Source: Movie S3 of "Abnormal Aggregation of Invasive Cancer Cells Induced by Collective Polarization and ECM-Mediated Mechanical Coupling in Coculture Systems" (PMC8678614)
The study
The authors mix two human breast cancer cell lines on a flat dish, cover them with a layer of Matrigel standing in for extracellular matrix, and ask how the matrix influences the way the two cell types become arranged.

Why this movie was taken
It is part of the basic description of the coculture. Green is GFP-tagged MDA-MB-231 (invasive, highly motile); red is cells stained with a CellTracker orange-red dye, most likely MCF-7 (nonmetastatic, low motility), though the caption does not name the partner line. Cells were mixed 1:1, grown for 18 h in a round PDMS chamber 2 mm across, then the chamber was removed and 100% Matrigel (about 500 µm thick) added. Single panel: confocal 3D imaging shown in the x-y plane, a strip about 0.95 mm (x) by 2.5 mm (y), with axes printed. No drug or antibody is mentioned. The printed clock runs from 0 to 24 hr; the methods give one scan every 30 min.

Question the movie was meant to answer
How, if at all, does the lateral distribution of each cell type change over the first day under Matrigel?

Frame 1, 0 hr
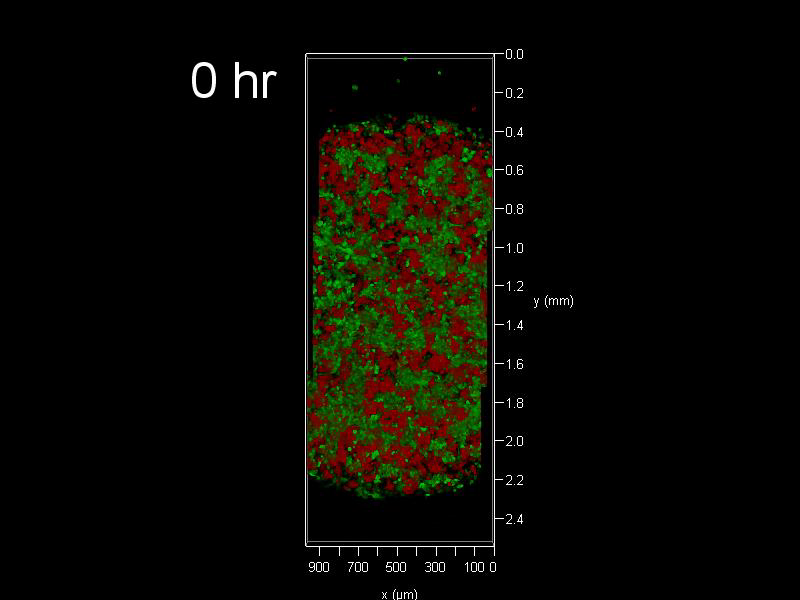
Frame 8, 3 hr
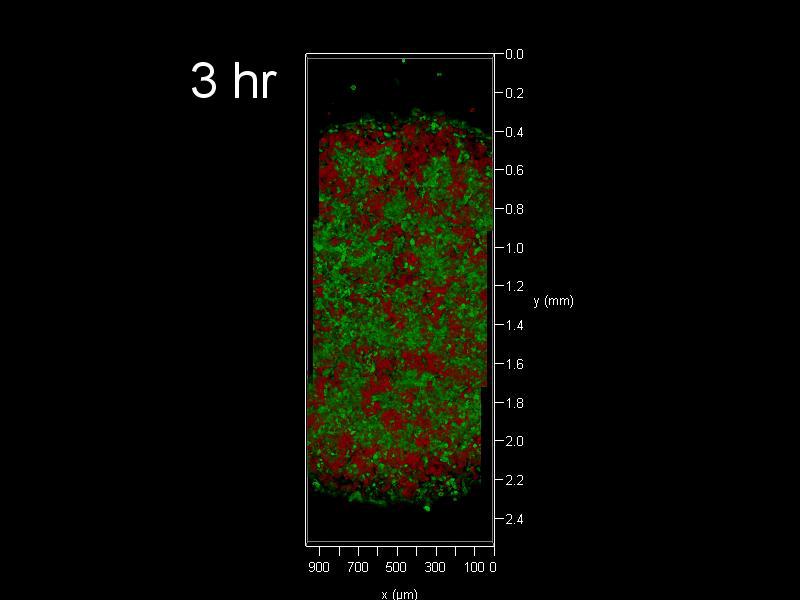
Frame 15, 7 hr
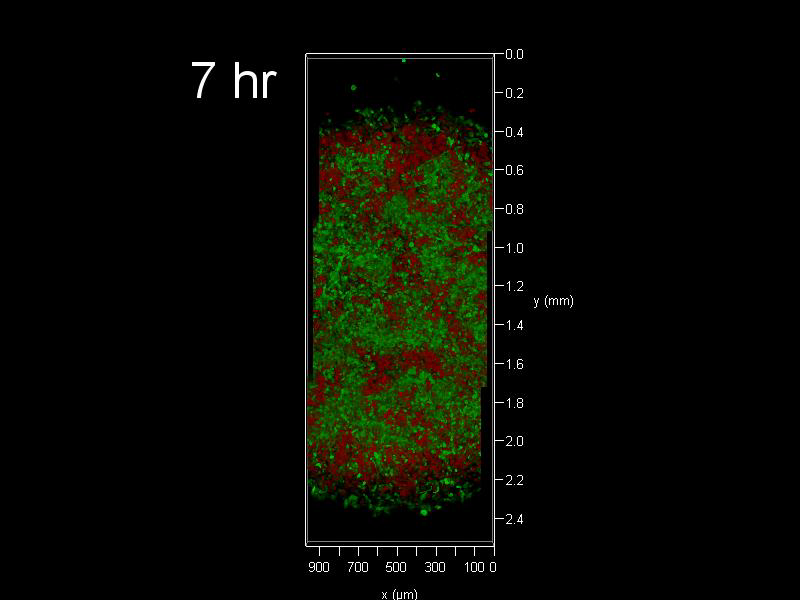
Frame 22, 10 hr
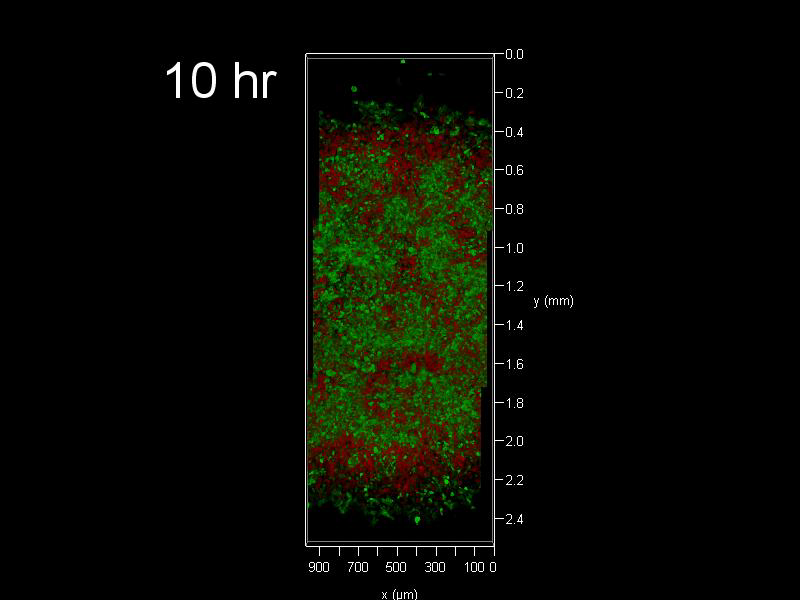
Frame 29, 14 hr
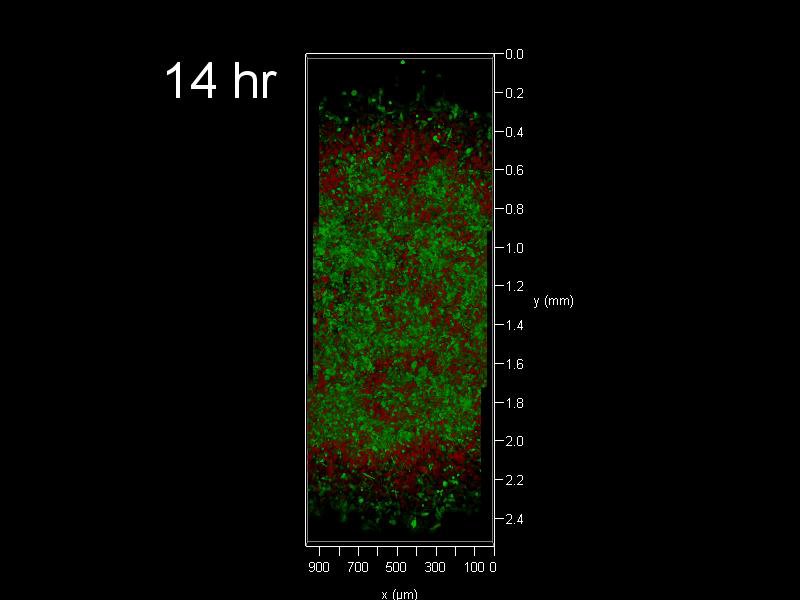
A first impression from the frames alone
MDA-MB-231 cells first spread over the sheet, then retract as a body: a possible wetting-to-dewetting switch. Seen: GFP-positive cells form a finer, more continuous mesh and close dark gaps by about 3 hr. From about 7-10 hr the GFP-rich mass reverses, and its two margins converge until 24 hr, exposing dyed bands. Notes measured inward speed rising from the middle toward the margins, with the core shortening from about 1.6 to 1.25 mm. Established: contractile cell layers can retract from a substrate when tension exceeds adhesion, usually with strong cell-cell adhesion, which MDA-MB-231 cells are known to lack. Inference: a weakly cohesive line behaves as one contractile layer, perhaps coupled through gel or cell-made matrix rather than cadherins. The delay of several hours suggests a build-up of matrix linkage or tension. The mass may also thicken, which this view cannot show.

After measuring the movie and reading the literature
Core shrinks inward while edge cells spread outward
Under a gel, the main mass of invasive breast cancer cells slowly draws together toward the centre, which the authors already report and explain by pulling through the gel, while the outer edge of the same cell type moves outward over much of the same day, so the sheet does not simply spread and then retract as one body.

No test of cause could be run here: there is no myosin or integrin treatment, cut or gel-free movie. What can be judged is motion, and the motion does not show one sheet that spreads and then peels back.

The core behaves largely as the first reader said. Gaps among the green cells close, fastest in the first 3 h and then until about 14 h. Both core margins converge, and the core shortens from about 1.76 to 1.25 mm (rescaled by). Local texture is carried inward, with speed rising from zero at mid-height to about 11 um/h at the margins, so fading alone cannot explain it.

The outer front does the opposite for much of the day. It advances in 8 of 8 edge-by-interval fits up to frame 31, about 15 h, and in frames 15-31 both core margins are already retreating. Spots in the front zone have an outward mean in 7 of 7 windows. Late evidence is weaker: only 1 of 4 later front fits is clearly outward, the wider outer zone shows no net outward motion in its last two windows, and some outer texture moves inward. By then radial strands cross the dyed band, so part of the outer zone may be pulled in. S1 repeats the split, with a ring moving from about 1000 to 1200 um while the core shrinks. S2 cannot score the rim.

Was there an early spread of the core? At most a small one: margins crept out 1-2 um/h in frames 7-15, and S1 area rose 1.5-4%, while S1 half-maximum radius did not rise. S1 contraction starts between 3 and 7.5 h depending on the measure, so I cannot say that the delay fails to repeat. 'Wetting then dewetting' of the whole body is unlikely but not excluded.

The inferred cause, coupling through gel rather than cadherins, is the paper's own conclusion, supported by bead motion, gel controls and antibodies. The supplement describes this movie: about 8 h of random motion and grouping, then inward motion with speed proportional to distance. All five main figures were viewed; the supplementary images could not be opened, and Fig S7 may plot cells leaving the centre.

The nearest outside results are MDA-MB-231 spheroids that pull basement membrane gel inward, with a dispersed halo in thinner matrix, and an MDCK sheet moving inward under collagen. What remains is the concurrent rim and the strands. Cutting strands, or scraping away the rim, while tracking the core margin would show whether the rim restrains the core: faster contraction would say yes, no change would say the motions are independent.

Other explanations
1) Wetting-to-dewetting switch of one layer, about 10%. For: linear inward velocity profile, quiet first 7 h in S3, small early outward creep (area rise in S1), late stall or inward motion of part of the outer zone. Against: outer front still advancing while the core margins retreat (8 of 8 fits to frame 31; S1); cadherin antibodies did not stop it. Local dewetting of the core from MCF-7 rather than dish remains open.
2) Signal loss or focus change mimicking retreat, about 5%. For: green dims late. Against: texture and spots are displaced inward.
3) MCF-7 carrying or squeezing the green cells, about 12%. For: red texture in the core converges at up to 7.4 um/h, SI calls the lines synchronised. Unresolved: red and green pixels are anticorrelated (-0.72 to -0.54), so red texture may be the negative of green; red beyond the core mostly moves little.
4) Chemotactic or random sorting without shared force, about 8%. Against: bead-rich gel edge moves with the margin. Not directly tested.

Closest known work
Nearest: PMC8678614 (source, opened): same delay, retraction, velocity profile, gel coupling and cadherin test. Left over: the outward rim concurrent with core contraction and the late strands, not discussed in the text read.
PMC13768457 (opened in part): MDA-MB-231 spheroids in basement membrane extract draw matrix inward beyond 500 um at mean 2.9 um/h; in thinner matrix one landmark moved 31 um/h and a halo of dispersed cells formed. Closest to a contracting core with dispersing halo; differs: spheroid start, no partner line.
PMC4149355 (opened in part): collagen overlay makes an MDCK sheet fold from the periphery and move inward; integrin-beta1 or Rac1 inhibition slows it; absent if either substrate was collagen-coated glass. Differs: cohesive epithelium, folding.
PMC6590889 (opened in part): MDA-MB-231 aggregate and coalesce in 3D Matrigel; cells start dispersed in gel.
PMC11908352 (opened in part): active wetting of epithelial spheroids as traction against contractile stress; spreading direction.
PMC11285874 (abstract only): flows in spreading adherent aggregates.
The original active-wetting paper was not found.

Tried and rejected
Red window matching as a test of independent MCF-7 motion: not decisive, red is nearly the negative of green. S1 diameters in a check have a wrong scale (text detected as scale bar); their relative change (+4% by 2.5-5 h, then decline) is still reported. Detection of the bar in a check printed nothing; 152 px was estimated from the displayed frame, giving 3.29 um/px for checks. The S1 outer threshold radius saturated; the radial profile was used. S2 layer thickness could not be judged: mean height changed a few pixels while green area fell over fourfold. Spot links in a check are capped at 5 px and understate speed; used for sign. No known-displacement control was run for the window matching.

